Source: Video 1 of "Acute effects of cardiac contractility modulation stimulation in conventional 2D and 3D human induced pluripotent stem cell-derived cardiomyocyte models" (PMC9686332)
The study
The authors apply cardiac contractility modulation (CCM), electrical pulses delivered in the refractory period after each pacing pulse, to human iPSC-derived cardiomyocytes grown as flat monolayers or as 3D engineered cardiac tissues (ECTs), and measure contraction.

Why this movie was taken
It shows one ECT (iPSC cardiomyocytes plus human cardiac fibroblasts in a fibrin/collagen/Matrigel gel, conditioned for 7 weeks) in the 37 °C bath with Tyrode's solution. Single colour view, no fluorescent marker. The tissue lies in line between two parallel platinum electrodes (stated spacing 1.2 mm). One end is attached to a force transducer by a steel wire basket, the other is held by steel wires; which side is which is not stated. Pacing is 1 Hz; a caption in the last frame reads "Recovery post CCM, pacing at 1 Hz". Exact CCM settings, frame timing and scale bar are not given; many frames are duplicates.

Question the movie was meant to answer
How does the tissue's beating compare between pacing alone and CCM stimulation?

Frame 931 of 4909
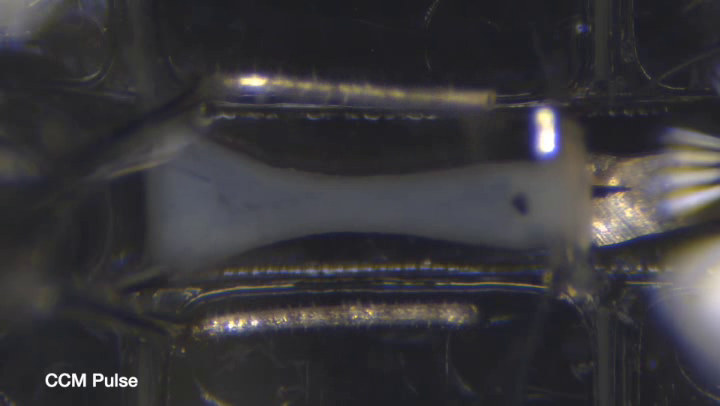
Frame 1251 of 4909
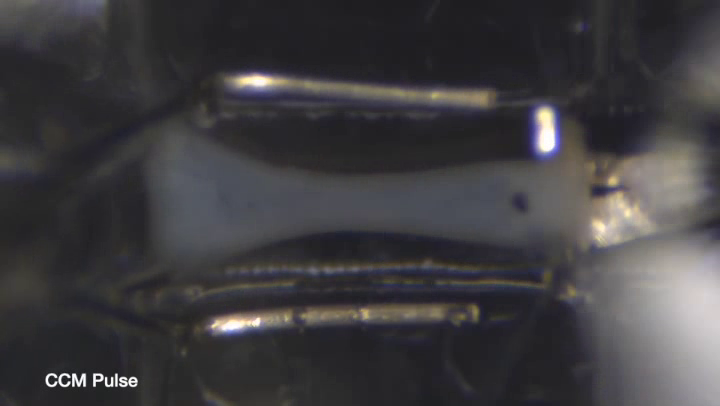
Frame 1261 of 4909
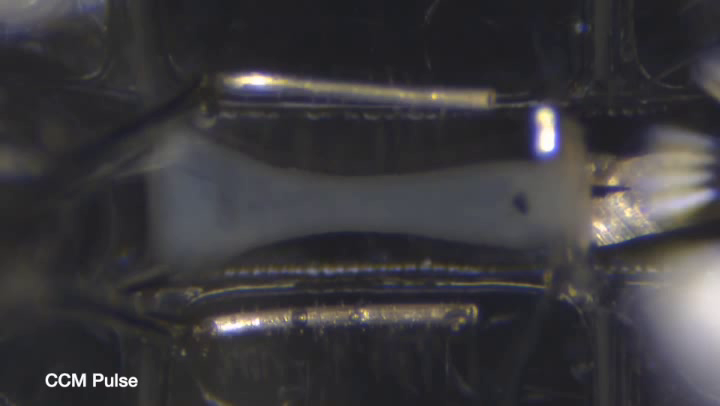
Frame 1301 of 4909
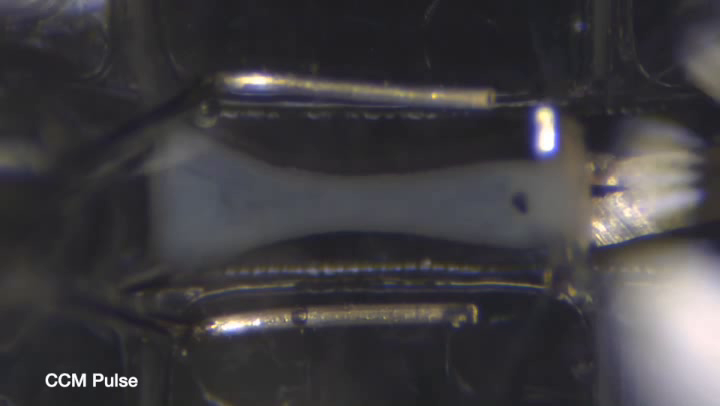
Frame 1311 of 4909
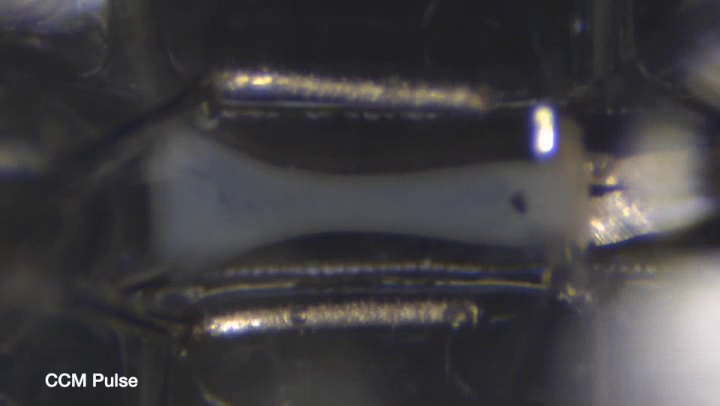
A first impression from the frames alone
The CCM effect builds over several beats and outlasts the last pulse by at least one full beat. Seen: the first pulsed beat (865) is about baseline size, the fourth pulls the holder about 1.4 times baseline, the tenth about 1.8 times, and the plateau is about 2.1 times. After gas stops (last seen at 3538), the next beat (3565) is still fully strengthened and the fourth unpulsed beat is about 1.5 times baseline. Established: a calcium store that fills and empties over several beats gives this kind of memory. Inference: the pulse mainly changes what later beats release, such as sarcoplasmic reticulum calcium, and not the force of the beat that receives it. The notes cite isolated rabbit myocytes as doing the opposite: strongest on the first CCM beat, then fading.

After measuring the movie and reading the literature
Stimulated heart strip strengthens and weakens over beats
When extra electrical pulses were switched on in one lab-grown human heart strip, it strengthened over about ten beats rather than at once, and the first beat after the pulses stopped was still full strength, a pattern the source paper's own force trace already shows.

What would prove the mechanism could not be run: no calcium signal, no store blocker and no counted pulse trains accompany this movie, and there is no second movie. The count is one strip, with one start and one end of stimulation.

A strip of human stem-cell heart muscle, paced once a second, is given extra pulses that should not trigger beats. The first reader said that it strengthens over several beats and stays strong for at least one beat after the pulses end. Both hold.

The movie comes as every ninth frame and a beat lasts 30 frames, so only every third beat is caught near its peak. Electrode gas dates the pulses: none up to frame 856, abundant at 865 and at 3538, gone at 3565. Against a baseline holder movement of 0.62 ± 0.05 pixels, the first pulsed beat is 1.14 times, the fourth 1.51, the tenth 2.13 and the plateau 2.2. The first beat without a pulse is still 2.13 times, and the fourth 1.54. Correcting for small drifts in beat timing puts the first pulsed beat at 1.0-1.1 times late baseline, the plateau at 1.9 times and the first unpulsed beat at plateau.

Some measurements cut the other way. Baseline creeps up before stimulation. The second and third pulsed beats are unresolved, and the second may already be clearly stronger. The speed of the climb differs between the two tracked landmarks.

The paper already shows the pattern. Figure 1B plots force with no upward jump at the start, a smooth climb, no drop at the end and a gradual decay; the abstract says effects 'gradually returned to baseline'. This movie's own force record is in a supplementary panel whose image could not be opened. Failing human heart slices also gain force gradually (PMC11851609), whereas isolated rabbit cells are strongest on the first pulsed beat (PMC4246583).

What carries the memory is inferred. A filling calcium store fits: the effect depends on pulse delay, disappears at high calcium, and the authors mention such stores. Bath chemistry from the gas could also build over seconds, but changing only the delay turns weakening into strengthening, which chemistry does not predict. Slow signalling and sodium load remain open.

Left as new are only the beat counts at two transitions. Full-rate force and calcium across one, two and four pulses, with and without SERCA block, would show whether the pulse spares the beat that receives it. The effect is real, but the authors have already plotted it.

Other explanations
1. Aliasing or phase drift. For: 9-frame sampling of a 30-frame beat; drift of about half a frame in baseline and recovery. Against: phase-corrected fits keep beat 1 at 1.0-1.1x and the first unpulsed beat at plateau; gas is locked at 30.0 frames; Fig. 1B force agrees. About 3%.
2. Upward drift already under way before CCM. For: baseline creeps from 0.69 to 0.84 px. Against: rise to 1.62 px during CCM and fall after it, both at the pulse transitions. About 3%.
3. Electrolysis products, pH or heating building up in the 600 µl bath. For: vigorous gas; seconds-scale build-up and clearance; the effect appears only from 7.5 V upward (Fig. 6). Against: changing only the delay, which should leave charge per beat unchanged, turns 0.8x into 2.5x. About 7%.
4. Slow signalling (beta-adrenergic/cAMP, troponin phosphorylation). For: metoprolol abolished CCM inotropy in whole rat heart (PMC4246583). Against: no neurons in the strip; the authors judge it incomplete for hiPSC cells (PMC8564440). About 20%.
5. Cytosolic sodium or Na/Ca-exchange load. Not separable here. About 10%.

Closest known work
Nearest: PMC9686332 (source, opened): Fig. 1B plots the gradual climb and decay. Left as new: only the beat counts at the two transitions (one strip).
PMC11851609 (passages read): failing human myocardial slices; CCM raised peak force gradually for up to 3 min, then stable, gone after CCM. Same build-up; slower, adult failing tissue.
PMC4246583 (passages read): isolated rabbit myocytes; first CCM beat calcium +32%, shortening +36%, then below control. Opposite time course, as the reader's notes said.
PMC8564440 (passages read): flexible 2D hiPSC monolayers; transient, but above baseline after the first beat.
PMC9630755 (passages read): neuron-muscle co-culture; amplitude stays raised after the first CCM beat.
PMC9948438 (opened): commentary on the source; no time course.

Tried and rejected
Rejected reading the series beat by beat: the deep dip every 90 frames is aliasing. Left-end and mid-strip tracks were not used: scene disturbance and noise. An exponential fit of the climb gave time constants of 5.2 ± 1.8 s (holder) and 23 ± 11 s (spot), which disagree, so no rate is claimed. The first tracking script failed on a library argument and was replaced. Phase correction lowered the plateau ratio from 2.2x to 1.9x, showed a creeping baseline, and left beats 2-3 unresolved. The literature searches covered open papers only.

